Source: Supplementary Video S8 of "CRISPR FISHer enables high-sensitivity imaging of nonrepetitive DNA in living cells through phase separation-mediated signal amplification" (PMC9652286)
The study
The authors develop a way to label chosen DNA sequences in living human cells. Nuclease-dead Cas9 (dCas9) and a guide RNA carrying two PP7 aptamers are directed to a target; the aptamers recruit foldon-GFP-PCP, a GFP fusion protein that forms trimers. They apply it to chromosomal genes, to small extrachromosomal circular DNAs (eccDNAs) and to viral DNA.

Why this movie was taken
It belongs to a set following individual labelled eccDNAs and chromosomal loci over time. The label reads eccPRKCB, an eccDNA identified by sequencing in HepG2 cells, a human liver cancer line. The guide RNA targets its junction sequence, which is absent from the linear genome. Left: 3D rendering of the GFP signal (green) in a boxed volume. Right: 3D plot of spot trajectories, axes in µm, with a time colour bar running from purple/blue to red; scale bar 2 µm. The trajectories cover a 5-min period; the frame interval is not given and no clock is printed.

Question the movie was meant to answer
How do the labelled eccPRKCB spots behave in space over a few minutes in a living cell?

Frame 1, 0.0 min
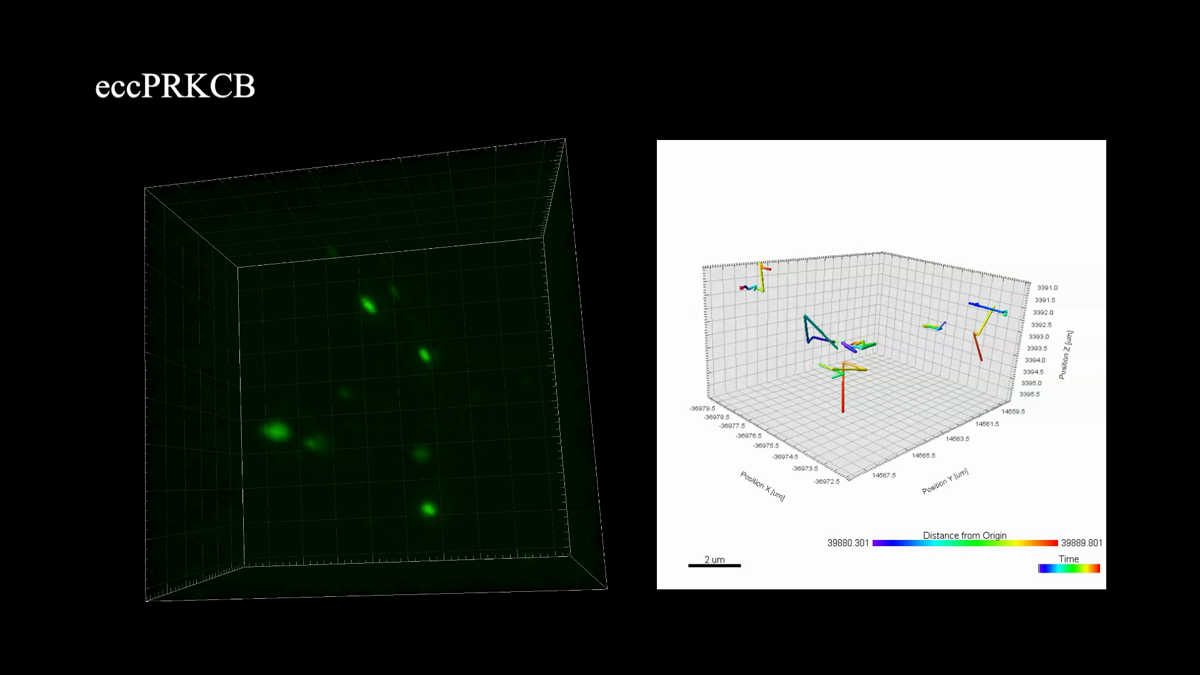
Circular DNA carrying part of the PRKCB region sits in this living HepG2 cell as a handful of separate foci. An eccDNA is closed on itself and generally lacks a centromere, so it is not held in a long chromosome fibre. In other work, chromosomal loci mostly jiggle within a few hundred nanometres over minutes because the polymer and its attachments restrain them; a small circle could wander farther, unless it binds chromatin or a nuclear body. dCas9 recognises the circle's junction without cutting it, and the guide's PP7 aptamers gather GFP trimers there, enough to outshine unbound probe. The movie tests how freely these circles travel.

At the start, four bright foci and several fainter ones lie apart over several micrometres, consistent with multiple copies rather than one shared cluster. The broadest focus may hold several circles, but brightness also depends on probe occupancy and depth, and axial blur stretches the spots. No nuclear marker is shown, so a nuclear location is assumed.

The plot already displays the finished paths: some stay compact, while others include jumps of around a micrometre or more, suggesting unequal mobility. The long vertical steps deserve caution, since depth is measured least precisely, and whole-cell drift is not excluded.

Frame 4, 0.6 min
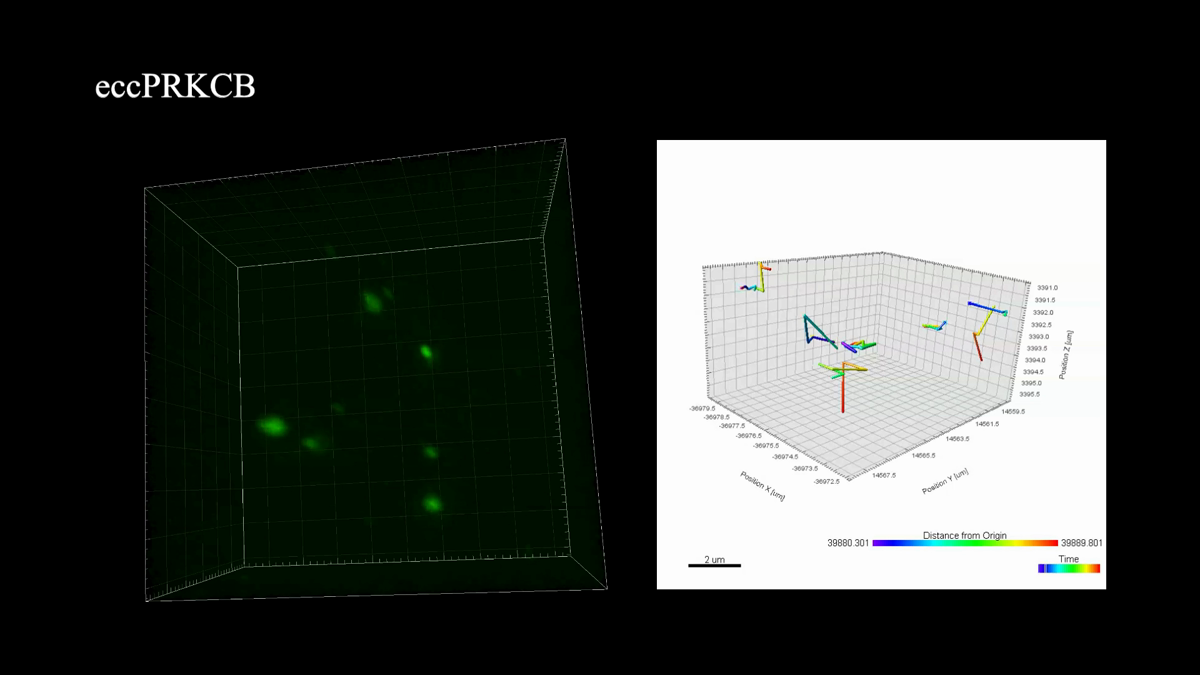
The eccPRKCB circles stay separate and mostly local over this first interval, jostling rather than crossing the cell. It is 36 seconds by playback, though evenly spaced volumes would make it nearer a minute. The brighter foci shift by less than their own width. The faint focus in the middle of the group and the one above the lowest bright focus move farther, in different directions. Several bright foci share a slight shift, so some cell drift or rotation is likely, but drift alone cannot explain these divergent steps. Thermal motion in a crowded, partly confining environment, with some circles perhaps transiently bound to chromatin, would give this unequal mobility; the movie cannot identify the tether.

The topmost bright focus and its faint companion close to about two-thirds of their starting distance and now touch, still as two spots. The topmost focus also dims and broadens, as does the lowest one more mildly, while the small focus above the lowest sharpens. Such opposite changes cannot come from bleaching alone and probably reflect movement in depth, though probe exchange or blurring by motion is possible. The main foci can still be matched, with no clear merging or splitting.

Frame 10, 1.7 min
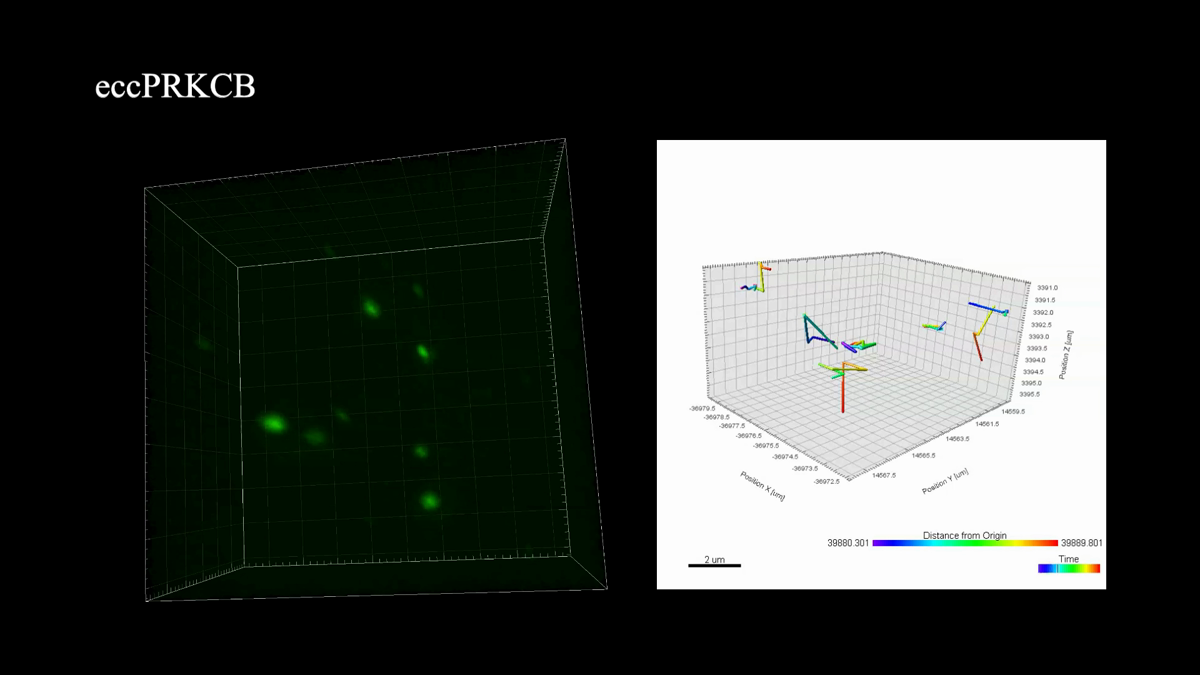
The eccPRKCB circles continue to move unequally: most bright foci keep to their own neighbourhoods over about a minute, while dimmer ones rearrange. The broadest, topmost and lowest foci each move less than their own width, but the focus above the lowest slides sideways by nearly its width, back to where it lay at the start. Its near neighbour hardly follows, so this step is not simply cell drift; going out and back is what a locally restrained circle would do. The middle focus shifts toward the lower foci a second time and draws closer to the broadest one's dim neighbour without merging.

The small companion that touched the topmost focus is gone, and an equally dim focus now lies well to its side. One circle may have moved off, which would suggest weak or no tethering, but with this gap one could equally have faded as another rose into view. Another dim focus appears at the far edge of the group, probably arriving from a different depth.

The topmost focus partly regains its sharpness while the broadest one's neighbour spreads and dims. Such opposite changes fit movement in depth, though probe exchange remains possible. The brightest foci together also carry slightly less light than at the start, so some slow bleaching may run underneath.

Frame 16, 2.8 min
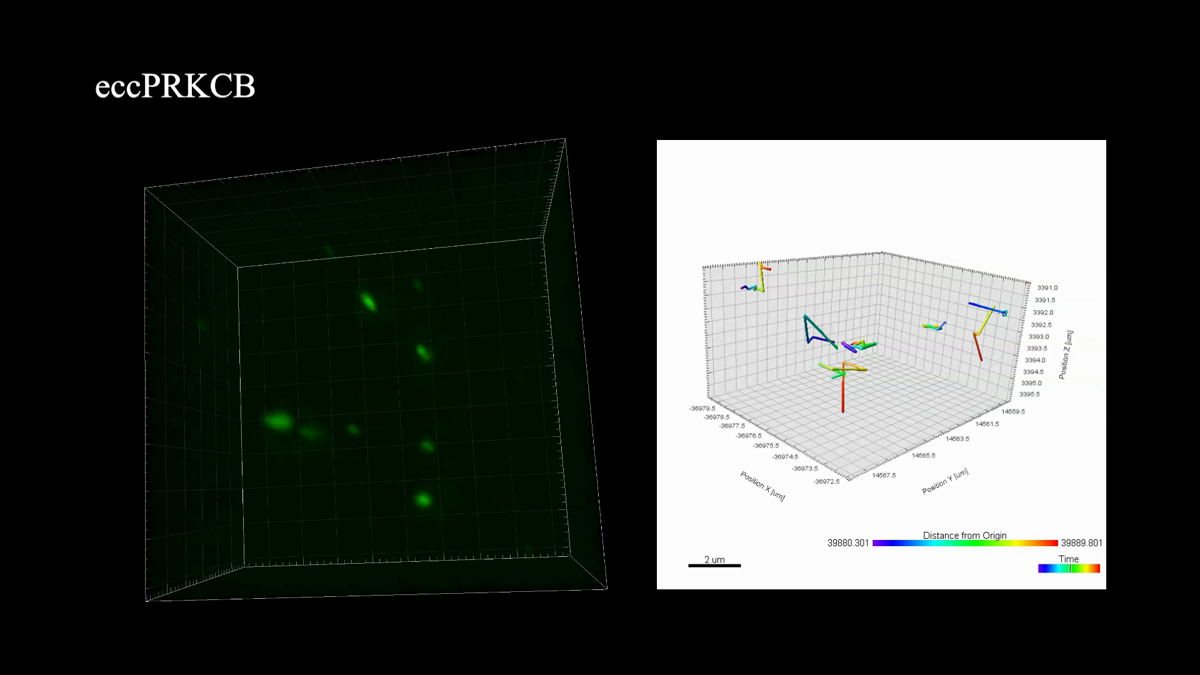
The middle eccPRKCB circle takes the largest clear step of this interval, while the other circles jostle within their own neighbourhoods and no focus visibly merges or splits. Distances between foci show the jostling best, because shared cell drift leaves them unchanged: the broadest focus and its dim neighbour edge toward each other, while the lowest focus and the one above it shift in opposite sideways directions. Most foci creep slightly toward the topmost end, so some drift probably continues, but the middle focus moves against it by about one and a half times its own length. This is its third step in a row toward the lower foci. The second focus from the top hardly moves.

Such mixed steps fit thermal motion in a crowded space, with the steadier circles perhaps bound to chromatin and the middle one less restrained; three steps the same way can arise by chance and do not establish directed transport. The dim focus beside the topmost one is still present and still apart, its origin unresolved. The topmost focus brightens and lengthens while the broadest one spreads and loses peak brightness, again suggesting changes in depth or probe occupancy on top of any slow bleaching.

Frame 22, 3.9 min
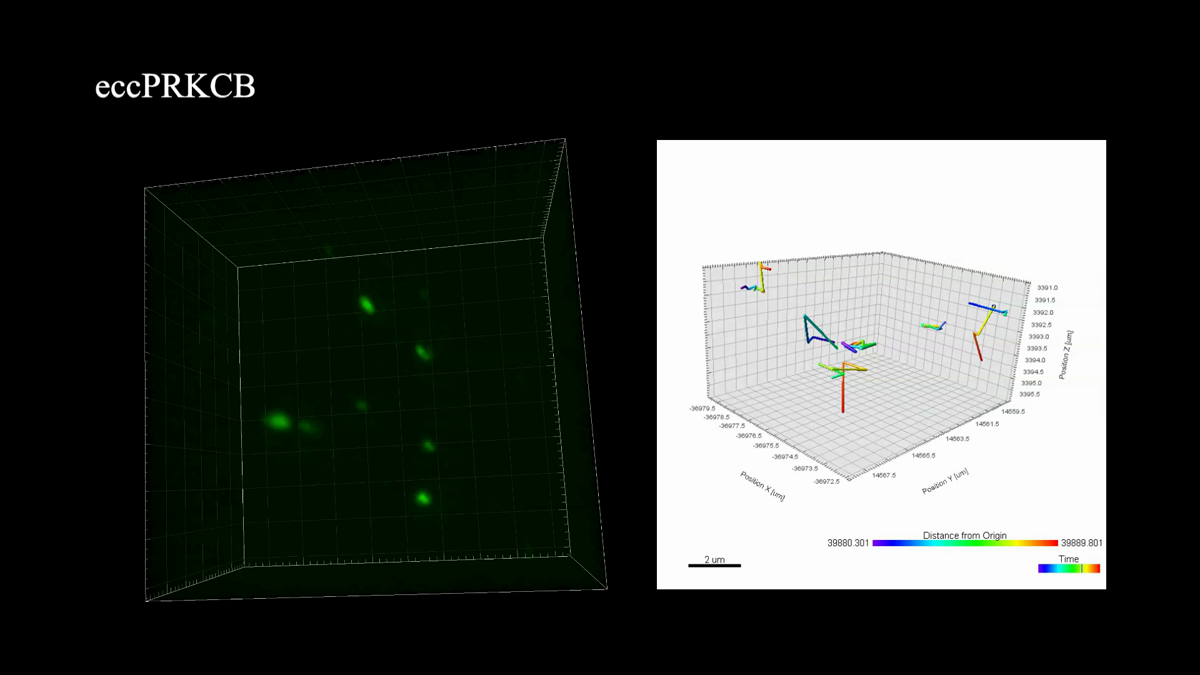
One eccPRKCB circle makes the largest step of this interval while most of the others hardly leave their places. The middle focus, beyond the broadest one's dim neighbour, shifts by roughly two of its own widths toward the topmost focus, reversing its earlier run toward the lower foci, and dims slightly. The broadest, second and lowest foci barely move, so cell drift cannot carry it. A reversal like this fits a circle that is loosely held or briefly released from chromatin, and speaks against steady transport. Motion in depth could explain part of the apparent shift, and across this gap replacement by another circle is not excluded.

The dim neighbour edges closer to the broadest focus again, yet they remain separate, so two approaches in a row show proximity but not binding. The dim focus beside the topmost one loses about half its brightness, shifts and nearly vanishes. This is much faster than the slow fading shared by several bright foci, so it suggests a local change in depth or probe occupancy.

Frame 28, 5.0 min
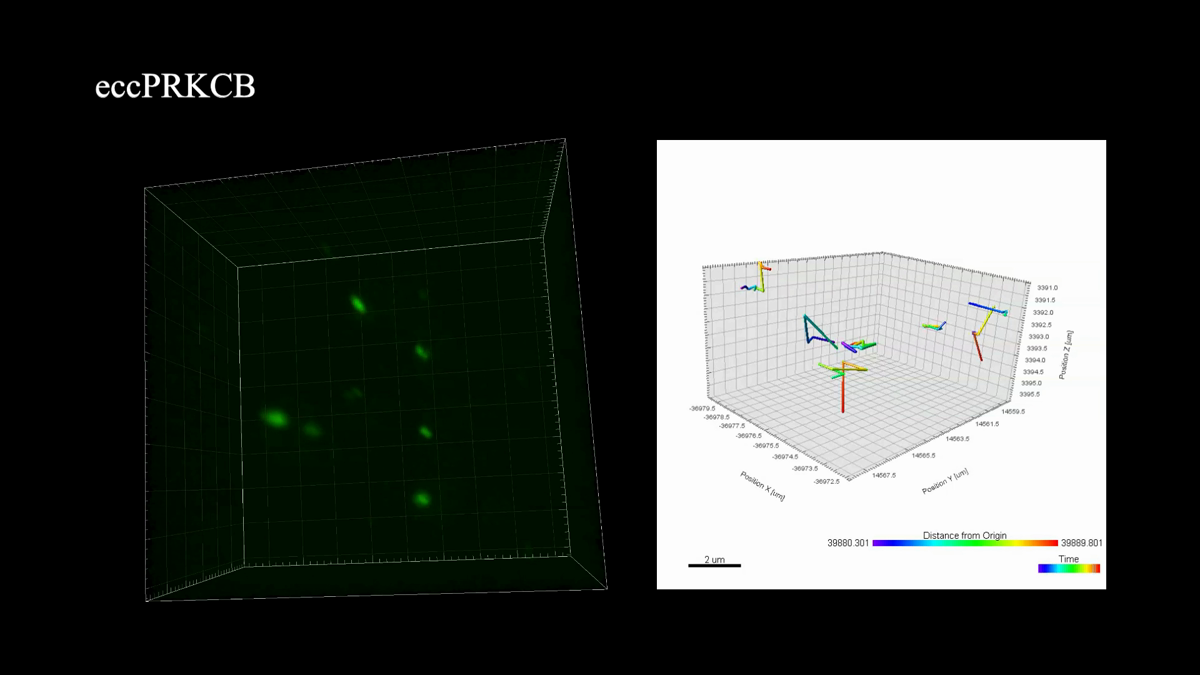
The eccPRKCB circles end the five minutes still scattered, with restrained and mobile copies side by side. The focus above the lowest now makes the clearest step, moving away from the lowest by at least its own width while the lowest and second foci hardly move. Cell drift cannot open that gap, so this circle probably gained temporary freedom from its surroundings; it also sharpens, so part of the shift may be in depth.

The broadest focus and its dim neighbour separate again, reversing two approaches. This favours chance proximity in a crowded space over stable binding. The topmost focus shifts sideways alone, whereas the mobile middle focus continues toward it, fading into two faint lobes. Motion during acquisition, a change in depth or two unresolved circles could produce that shape, so it is not evidence of splitting.

Across the movie, the circles mostly jostle locally, with occasional larger steps in differing directions. Beneath this, the broadest focus, its neighbour and the two lowest foci have crept the same way, toward the topmost end, by roughly a focus width, while the second focus barely moved. That shared part is probably drift, rotation or deformation of the cell rather than travel by single circles. The brightest foci have also lost about a fifth to two-fifths of their light, as gradual bleaching would cause. Confined diffusion with intermittent chromatin contact fits the individual motion, but the contacts themselves are unseen.

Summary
In this HepG2 cell, dCas9 and its guide RNA bind the eccPRKCB junction, and PP7 aptamers gather foldon-GFP-PCP there, so each labelled site shows as a focus. One focus may hold more than one circle. At 0.0 min several foci lie micrometres apart. By 0.6 min most have shifted by less than their own width, while the faint middle focus has moved farther and the topmost focus and its companion have come to touch. By 1.7 min the companion is gone, with a similar spot well to the side. The middle focus moves toward the lower foci until 2.8 min, then turns back by 3.9 min; at 5.0 min a faint signal lies about a focus width from its start, if it is the same circle. The broadest focus and its neighbour draw together from 1.7 to 3.9 min, then separate. The focus above the lowest steps sideways and back by 1.7 min, and steps away from the lowest by 5.0 min. The second focus stays nearly still. Foci dim and sharpen individually, probably through depth or probe occupancy, over a slow loss of a fifth to two-fifths of the brightest foci's light that fits bleaching. Thermal motion under local restraint, perhaps intermittent chromatin binding, would explain this behaviour.

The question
Partly answered. The labelled circles remain dispersed, and most jostle within a small neighbourhood, while a few make larger steps in differing directions over a slow shared creep. The 0.0 and 5.0 min frames show that the main arrangement persists; 2.8 to 3.9 min shows the middle focus moving while its neighbours stay put, and 3.9 to 5.0 min shows the focus above the lowest doing so. The plot supports this, with paths about 1 to 2 µm across, some including single jumps of a micrometre or more. In the study's companion movies, chromosomal Chr13 repeats trace paths under about 1 µm, while several eccGABRR1 paths span several micrometres, so eccPRKCB looks intermediate; these are single cells seen in perspective, and linking errors are possible. Some plotted paths carry only early or only late time colours, so tracks may be broken. The images show six volumes against eleven plotted time points, so faster motion is missed and speeds are uncertain. Without drift correction, diffusion analysis, a nuclear marker or a chromosomal locus in the same cell, confinement and its cause remain unproven.

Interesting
First, the middle focus appears to leave and return. This could mean an elastic tether or a local compartment, rather than free wandering. Confidence is low, because it is faint and may have been replaced by another circle. Faster volumetric imaging with two-colour labelling of the same circle would test this.

Second, the broadest focus, its neighbour and the two lowest foci all end shifted toward the topmost foci, whereas the second focus barely moves. Nearby circles may ride on a shared chromatin domain or a deforming nucleus. Confidence is low to moderate, since rotation in depth could look similar. Co-imaging chromatin and the nuclear envelope, then correlating motion with distance, would separate these.

Third, circles with the same junction differ in mobility. They may differ in chromatin binding, transcription or copy number per focus. In other work in HepG2 cells, copies of eccBEND3 in one cell also differed over 10 seconds, two confined and one hopping intermittently (PMC12786294). Confidence is moderate for the difference and low for its cause. Long tracks with nascent RNA labelling, transcription inhibition and calibrated intensities could test it.

